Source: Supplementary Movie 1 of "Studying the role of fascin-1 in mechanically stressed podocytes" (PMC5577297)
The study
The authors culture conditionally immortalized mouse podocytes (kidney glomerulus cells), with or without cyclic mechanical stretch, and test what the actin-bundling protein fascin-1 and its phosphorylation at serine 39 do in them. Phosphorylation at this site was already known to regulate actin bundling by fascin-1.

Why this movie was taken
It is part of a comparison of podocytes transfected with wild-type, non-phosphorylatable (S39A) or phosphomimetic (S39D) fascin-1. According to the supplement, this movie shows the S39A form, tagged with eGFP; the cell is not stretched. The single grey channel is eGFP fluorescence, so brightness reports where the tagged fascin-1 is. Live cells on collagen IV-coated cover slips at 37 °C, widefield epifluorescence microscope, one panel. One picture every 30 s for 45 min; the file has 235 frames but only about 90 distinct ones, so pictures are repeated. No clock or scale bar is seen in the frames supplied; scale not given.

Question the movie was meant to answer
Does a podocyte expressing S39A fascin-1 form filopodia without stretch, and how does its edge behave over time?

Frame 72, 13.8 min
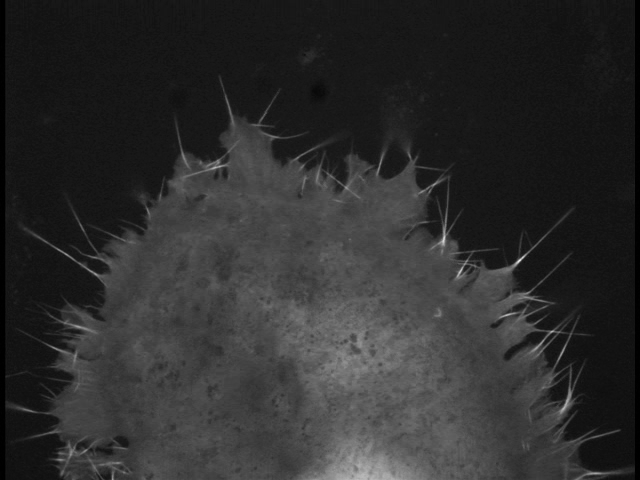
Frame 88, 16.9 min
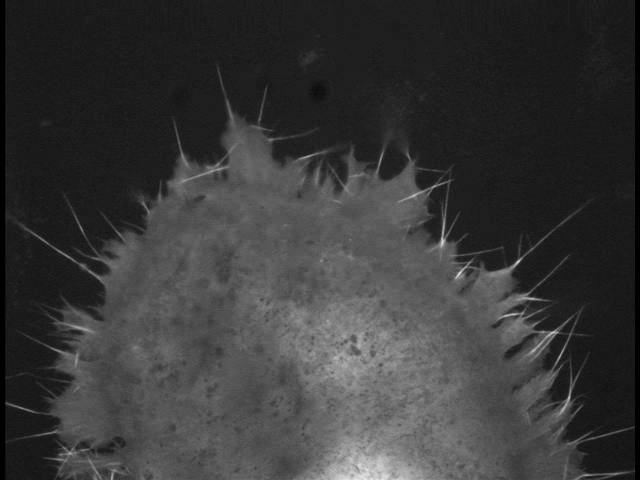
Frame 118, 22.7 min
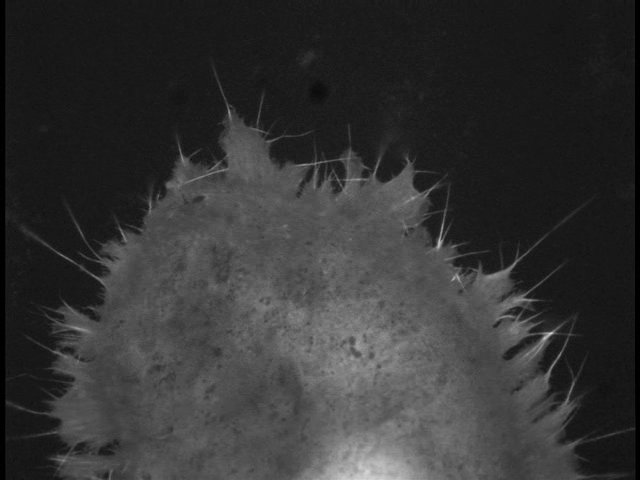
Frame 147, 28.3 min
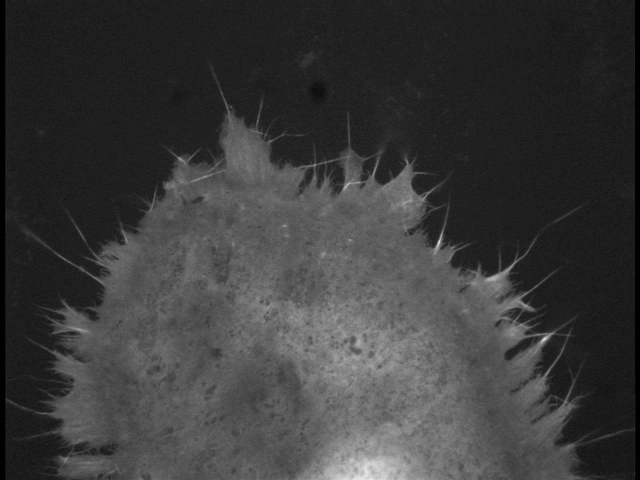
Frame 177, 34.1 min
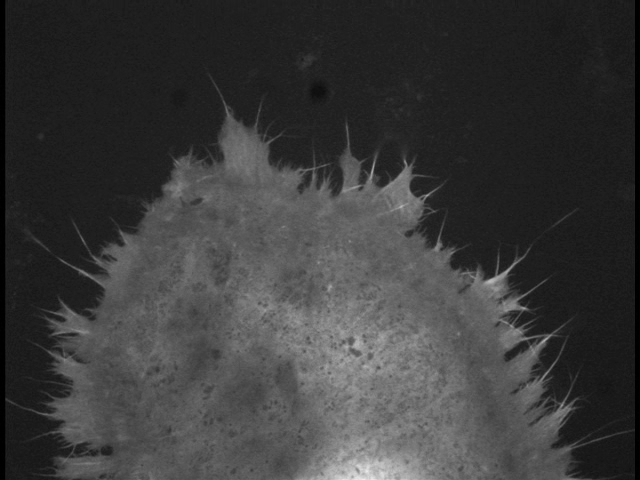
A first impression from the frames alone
A long filopodium bends at a stretch already poor in S39A fascin-1. Seen: the shaft is nearly straight until about 25 min and clearly bent by about 28 min. According to the notes, the bend site was already dim by about 20-23 min; the shaft straightens again as it is drawn in. Established: in growth cones, filopodia bend mainly at the transition between cofilin-rich and fascin-rich bundle [PMC9068697]. Inference: a local gap in cross-linking makes a weak hinge, even though this fascin cannot be phosphorylated at serine 39, so fascin loss there would need another route such as cofilin competition. The order, gap before bend, is the useful part. A local tilt out of focus could cause both dimming and apparent bending.

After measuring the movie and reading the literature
Filopodium bends where fascin had already thinned
In one long finger-like protrusion of a single kidney podocyte, a stretch of the shaft lost tagged fascin and a few minutes later the shaft bent there, but a second protrusion with a similar gap bent mostly elsewhere, so it is untested whether the gap causes bending.

The count and its limits come first. One shaft of one cell shows a fascin gap followed by an abrupt bend in that gap. Two of seven traced shafts opened an internal gap, and only one of those two bent mainly there. The paper has no other movie, and there is no actin, membrane or cofilin channel, so cause and mechanism are untested.

A filopodium is stiff because fascin ties its actin filaments into a bundle. In the long upper-right filopodium a shallow minimum of tagged fascin is present early. At frames 117-120 it holds 28-31 units against 63-70 beyond it. The angle across it stays at or below 7 degrees from frame 77 to 133, then reaches 17 at 136 and 27 at 148. Curvature peaks at s=51 px and intensity is lowest at s=53; only 2 of 54 circular shifts match as well, although the dim stretch covers 41% of the length. Dimming is not accompanied by widening, so simple defocus does not explain it. Much of the deepening comes after the bend begins. Straightening is partial.

The gap grows mainly from its inner side: between frames 111 and 178 the inner edge recedes about 21 px and the outer edge about 4 px; later the outer edge moves too. Separation of a receding inner bundle from a slower distal segment is my inference.

Several measurements speak against a simple hinge. In the very picture in which the shaft bent, a gapless neighbour bowed by 1.5-2 px, about 10 degrees. The main shaft gained an opposite bend in its bright base at the same time. The left long filopodium opened a clear gap, 106 to about 20 units, but bent only to about 11 degrees across it, while its largest bend was in bright shaft. Another gapless shaft kept an 11-13 degree bend. A force acting on more than one filopodium may therefore have been the trigger, with thinness at most deciding where this one gave way. I put that at about even odds.

The source paper says only that filopodia were highly dynamic; text passages, the supplement and Figs 2-5 show no such measurement. The nearest known result is the kinking of growth-cone filopodia at fascin-poor, cofilin-decorated stretches; purified cofilin removes fascin from bundles. What remains new is one podocyte shaft, with S39A fascin, in which the order can be followed. Two-colour actin and fascin imaging of many shafts, scoring bends with and without gaps, would decide it.

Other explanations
1. Force from the base, twist or a shared disturbance bent the shaft, and overlap with the gap is coincidence. For: a neighbour bowed in the same picture; a simultaneous opposite bend in the bright base; gapless bent shafts; the dim stretch is 41% of the length. Twist-driven buckling is known (PMC8960877). Against: the match of curvature and intensity within the shaft (2 of 54 shifts as extreme). About 40%. As the trigger only, with the gap setting the place, it is compatible with the best reading.

2. On the nature of the gap: loss or severing of the whole actin bundle rather than fascin leaving intact actin. For: signal falls to about 10-20% and the two bright ends separate. Against: cannot be tested without an actin channel. About 55%, inference.

3. Medium flow. For: two shafts moved in one picture. Against: the main shaft bowed up and left, the neighbour to the right, and the cell and most shafts did not shift. About 5%.

4. Tilt out of focus. Against: no widening with the drop, sharp distal shaft during the bend, 5-6 px in-plane displacement. About 5%.

5. Stage jump, splice, repeated pictures, bleaching. Against; bleaching is not local. About 1-2%.

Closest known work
Nearest: PMC9068697 (passages opened). Growth-cone filopodia bend mainly at the transition between cofilin-rich base and fascin-rich tip; a tomogram shows a kink with fascin-linked actin on both sides and cofilin-decorated actin between; bundles kink and break. Same: a fascin-poor stretch between bundled stretches coincides with a kink. Different: neurons, cofilin imaged, mostly near the base. Left as new: one S39A podocyte shaft in which the gap is followed for minutes before the bend.

PMC10949937 (passages opened): in vitro, cofilin clusters remove fascin locally, and anchored bundles fragment faster; the authors link this to filopodial kinks. A route for fascin loss other than S39 phosphorylation; not tested here.

PMC8960877 (passages opened): twist-driven buckling; rival cause.

PMC3488970 (passages opened): S39A fascin-actin interaction still needs Rho/Rho kinase; no local gaps in the passages read.

PMC2910478 (passages opened): uneven distribution of bundling proteins along filopodia; no gap-then-bend in the passages read.

PMC10802278 (abstract only): fascin crosslinks allow flexible bundles.

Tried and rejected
Defocus as sole cause: width did not rise with the drop. Stage jump: none. My earlier statement that no neighbour moved was wrong: measurement found one gapless neighbour bowing in the same picture. My earlier statement that the outer gap edge is fixed was too strong: it moves about 4 px by frame 178 and 12 px by 200. Contour-to-chord test of compression: 1.016 to 1.03, contaminated by base steepening, so no compression claimed. Some curvature values are spurious at crossings and tips (R3 values of about 55 deg) and were ignored. The fixed 50-unit threshold for the inner edge was replaced by a half-height edge because overall brightness changes.

